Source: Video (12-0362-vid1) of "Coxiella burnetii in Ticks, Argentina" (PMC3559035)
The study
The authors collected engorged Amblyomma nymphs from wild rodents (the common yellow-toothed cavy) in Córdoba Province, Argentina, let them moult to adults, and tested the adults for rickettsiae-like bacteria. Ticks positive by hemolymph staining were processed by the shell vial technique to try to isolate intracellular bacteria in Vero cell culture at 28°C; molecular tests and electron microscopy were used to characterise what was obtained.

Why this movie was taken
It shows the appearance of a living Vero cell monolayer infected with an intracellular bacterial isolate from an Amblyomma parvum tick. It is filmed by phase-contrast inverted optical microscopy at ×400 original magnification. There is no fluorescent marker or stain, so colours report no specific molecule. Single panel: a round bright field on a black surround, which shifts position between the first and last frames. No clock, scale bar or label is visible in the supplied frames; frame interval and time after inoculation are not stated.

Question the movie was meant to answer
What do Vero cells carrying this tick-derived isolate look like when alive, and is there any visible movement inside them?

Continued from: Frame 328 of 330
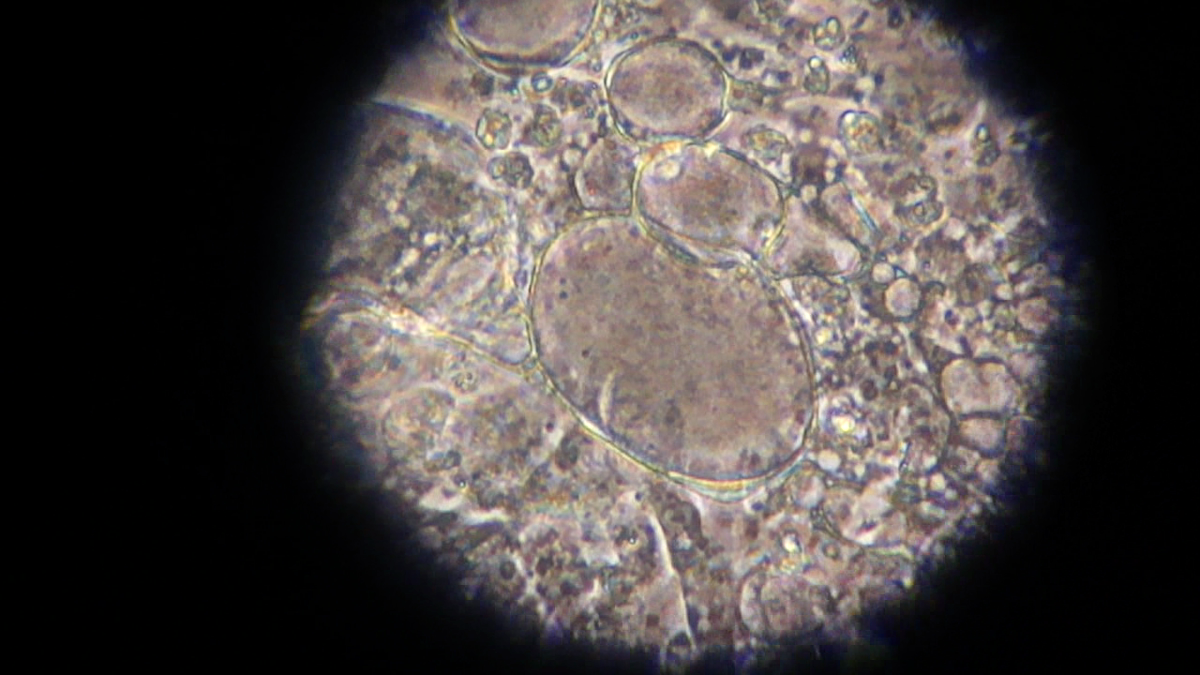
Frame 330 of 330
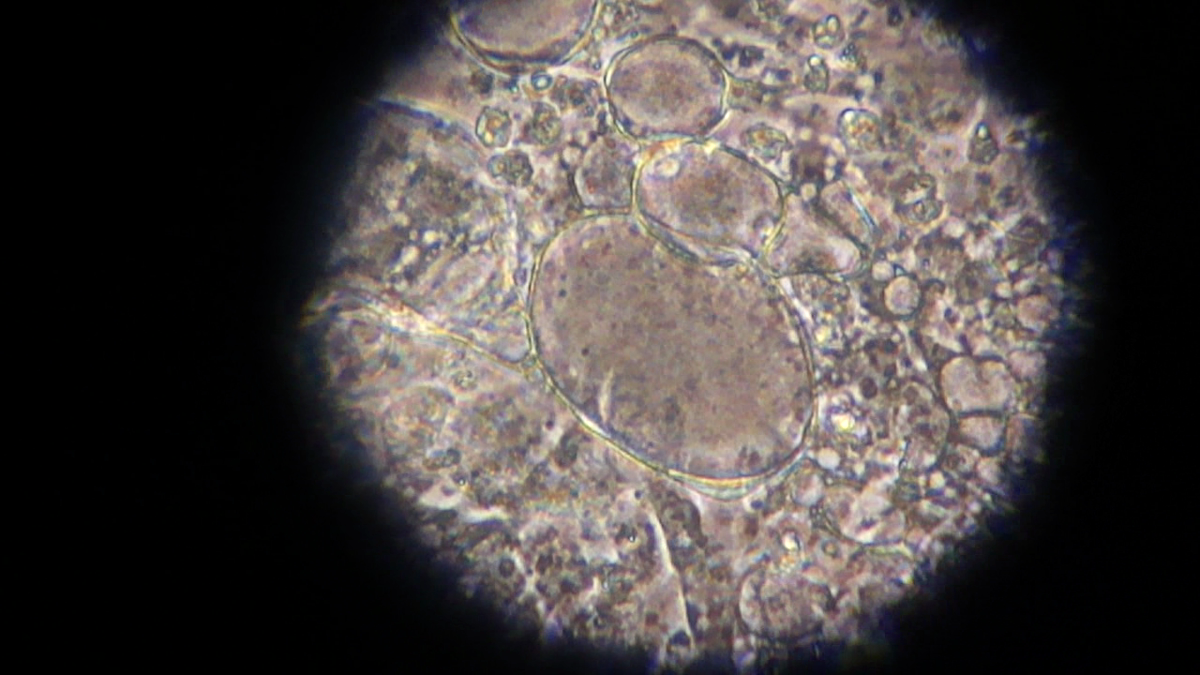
The infected cells show no resolvable reorganisation in these last two frames. The giant compartment, its rounded neighbours and the notched vacuole shift together by a tiny amount, with no fusion, swelling or rupture, and the cells dimming along one margin are only losing illumination.

Within the giant compartment, the group of dark specks beside the far wall looks more distinct again and is still together. That supports a focus change, rather than dispersal, as the reason it faded earlier, and fits wall-associated particles. Many fine dots across the compartment also look crisper, too abruptly for bacterial multiplication. The two conspicuous specks keep their spacing within error.

The movie therefore ends with mobile particles in large, stable vacuoles, an arrangement compatible with Coxiella. Two specks in the giant compartment have clearly wandered independently, and the rounded compartments beside it have churned throughout, while a few wall-associated specks and the cytoplasmic granules have not moved. Brownian motion in fluid is the simplest cause. Whether the particles are bacteria, and which, must come from the molecular tests and electron microscopy.

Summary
Vero cells host an intracellular tick bacterium here, and many contain fluid-filled compartments. One giant oval compartment dominates, with fine particles scattered through it. Its smooth outline suggests a membrane under tension, while flat-faced vacuoles nearby are probably shaped by crowding. Refractile rounded bodies suggest some cells are dying.

From frame 1 to 330 (about 11–13 s if filmed at ordinary video rate; the true interval is unknown), no compartment visibly fuses, bursts or swells, and cytoplasmic granules stay in place. The contents of the large compartments do move. Two conspicuous specks in the giant one wander independently, each over a patch one and a half to two speck-widths across. Their mean squared displacement rises almost in proportion to time, as in diffusion, while that of cytoplasmic granules stays nearly flat. Fine texture churns inside the rounded compartments beside it and, more weakly, across the giant lumen; the churning stops at the walls and continues when focus is steady (frames 269–311). Brownian motion in fluid is the simplest cause. In other work, Coxiella occupies a spacious, acidic, lysosome-derived vacuole (PMC11977307) formed by repeated fusion (PMC6331085); the arrangement resembles this, but neither fusion nor acidity was observed. A faint out-of-focus disc also drifts steadily over the monolayer, about 0.7 of the giant compartment's length in all; it is probably debris or a detached cell in the medium.

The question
The movie shows living-culture Vero cells with very large and many smaller vacuoles, with particles scattered singly in the giant one (frames 1, 240 and 330), and there is movement inside them. It is clear for two specks (frames 58, 100, 124, 161, 224, 263 and 311) and for the contents of the rounded neighbours, and supported, with less certainty, for the giant compartment's finest dots, which are close to image noise. I see no directed swimming. The vacuole resembles a Coxiella-type compartment more than compact Ehrlichia or Anaplasma clusters. However, there is no uninfected control or scale bar, stress can vacuolate Vero cells, and appearance cannot identify the particles or the organism.

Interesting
1. Within one giant compartment, some particles roam while a group beside the far wall keeps the same arrangement throughout. The fixed ones could be membrane-attached bacteria or granules in overlying cytoplasm. Confidence is high for the difference, low for its cause. High-speed tracking at a known scale and frame rate, DNA staining and focal sectioning could separate these.

2. The notched vacuole beside flat-faced neighbours keeps two lobes while its contents shift. Crowding or overlap is likelier than recent free fusion, with low-to-moderate confidence. Three-dimensional membrane imaging over hours, with a fluid-phase dye, would show whether the lobes connect and whether these vacuoles fuse.

3. The compartment adjoining the giant one has a darker granular centre that churns more than the giant lumen does, so an overlying nucleus is unlikely. It could be a vacuole with more crowded bacteria, or a swollen cell or bleb, whose cytoplasm can become unusually fluid (PMC7817837); confidence is low. Staining for DNA, LAMP1 and bacterial antigen, alongside uninfected cells, would distinguish these and show whether vacuoles differ in stage or bacterial load.

